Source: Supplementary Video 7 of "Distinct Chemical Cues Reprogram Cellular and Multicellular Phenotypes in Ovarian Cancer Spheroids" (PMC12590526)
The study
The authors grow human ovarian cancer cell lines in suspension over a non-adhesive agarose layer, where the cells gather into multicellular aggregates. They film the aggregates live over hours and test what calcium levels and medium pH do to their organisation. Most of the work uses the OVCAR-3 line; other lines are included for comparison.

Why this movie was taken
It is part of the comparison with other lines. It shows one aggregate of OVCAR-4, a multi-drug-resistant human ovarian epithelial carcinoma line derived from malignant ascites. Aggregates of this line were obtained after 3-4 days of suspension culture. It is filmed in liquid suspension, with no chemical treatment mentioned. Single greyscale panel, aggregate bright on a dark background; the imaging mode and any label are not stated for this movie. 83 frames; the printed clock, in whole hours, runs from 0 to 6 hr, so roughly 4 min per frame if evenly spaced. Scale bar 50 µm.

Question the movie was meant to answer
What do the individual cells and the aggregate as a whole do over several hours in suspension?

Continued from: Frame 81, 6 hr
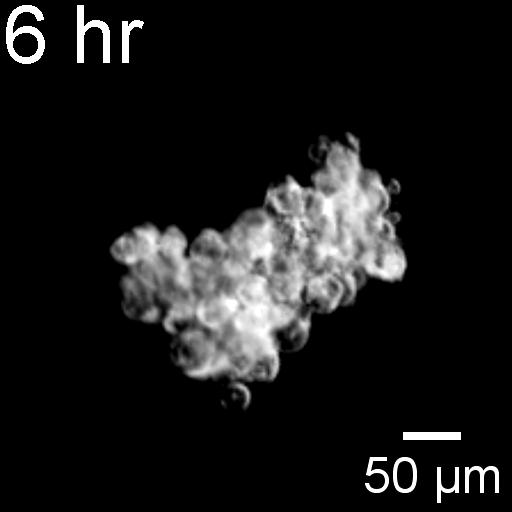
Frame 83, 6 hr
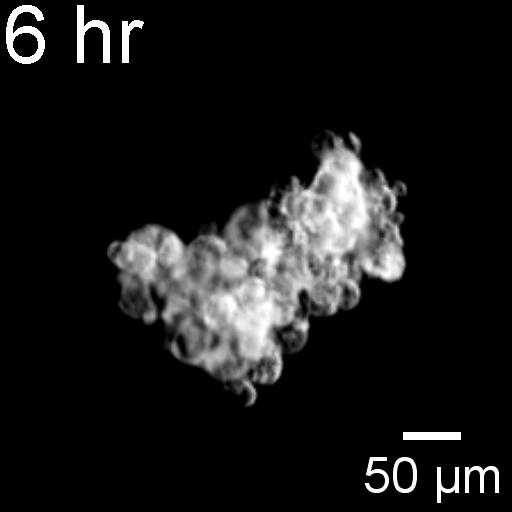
The aggregate ends the movie by rolling or being refocused once more as an attached cluster. Over about 10 minutes, the first frame interval brings only small shifts: the upper lobe's angular cell at the cleft looks round again. The ring-like body keeps touching the lower dome throughout as an open crescent, so its contact holds.

The second interval changes texture across both lobes, with almost no turn in the image plane. The rounded cell gives way to a ragged edge of small rings, the smooth cleft bulge returns about 40 µm wide, and the paired inner-end bodies appear within one broad dome. So sudden a change favours rolling or refocusing over fusion or blebbing. Dark gaps also open beside the inner end and on the underside, probably existing grooves between weakly joined cells.

Across nearly seven hours, the contacts hold the cluster together but do not round it up: it stays bilobed and lumpy, with flexible groups and no whole cell clearly shed. Active rearrangement remains hard to separate from passive motion.

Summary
OVCAR-4 cells in suspension have no substrate to spread on, so the aggregate's form depends on how strongly neighbours adhere, set against cortical tension in each cell. Here, contacts hold the cluster together without smoothing it, in line with earlier work in which OVCAR-4 formed dysmorphic solid clusters (PMC8358442). At 0 hr it is a lumpy, bilobed body about 240 µm long, and from the first hour its lobes turn unequally, as if the neck were a flexible hinge. Just before 2 hr a terminal body appears to part from its stalk by a few micrometres, but within about half an hour it is drawn back against the lobe, and it hangs and returns again around 3 hr. Near the end of hour 3 the whole cluster pivots by about 9° in five minutes; afterwards one lobe often turns or rolls more than the other, and rounded cells come in and out of view. Late in hour 5 the upper lobe bends about 9° against the lower, then swings back over the next three-quarters of an hour. Cleft fillings at 4-6 hr reverse. At the end, after nearly seven hours, the aggregate is still uncompacted, about 270 µm long in projection, with small rings at its edges. Flexing lobes, or just a new viewing angle, could explain the extra length. Fluid motion probably drives many of the sudden changes: a free speck drifts past at about 6 µm/min around 1 hr, so the medium probably moves. Refocusing may also contribute to the jumps, and active contraction to slower changes.

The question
The movie answers this partly. The whole aggregate clearly stays cohesive and bilobed, tips and flexes, and does not round into a smooth spheroid; the 0, 3 and 6 hr frames show this. Peripheral cells and small groups bulge individually and change position, and frames late in hour 1 show a loosely tethered body that later rejoined. No whole cell clearly leaves, and no division is recognisable. The movie does not establish whether individual cells crawl or exchange neighbours, because rolling and refocusing hide identities, or whether they survive, because viability is untested. In OVCAR-3, early solid clusters did show motile cells rearranging, while mature hollow ones did not (PMC8358442), so such exchange is plausible here but not shown. The paper's OVCAR-3 movies show hollow spheroids whose lumens shrink and re-expand; this aggregate shows no such cycle. One untreated aggregate cannot show how typical it is of OVCAR-4.

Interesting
1. The lobes move as attached groups around a flexible neck (first hour, again at 4, 5 and 6 hr), turning by 4-9° relative to each other in five minutes. Smaller clusters may have joined without fully integrating; in OVCAR-3, early solid spheroids do coalesce and mature hollow ones do not (PMC8358442). I am fairly sure of the unequal movement, but unsure of its origin or drive. Mix two differently labelled clusters, then image in 3D with tracer beads for flow, with and without blebbistatin.

2. The terminal body seems to separate late in hour 1, then returns. A faint signal still spans the gap, so a thin tether could let groups hang loose without shedding, which might matter for dissemination in ascites. Return is well supported, the tether only inferred. Use a membrane label with light-sheet imaging, and stain for cadherins and fibronectin.

3. Dark-centred, bright-rimmed bodies recur from 3 hr, and rings about 10 µm wide edge the upper lobe at 6 hr. One such ring, near 5 hr, formed from a tag below the upper lobe and looked detached before it was lost from view. They could be blebs, vacuolated cells or apoptotic fragments, or partly optical. Confidence is low. Test with annexin V, propidium iodide, nuclear and membrane labels, through focus.

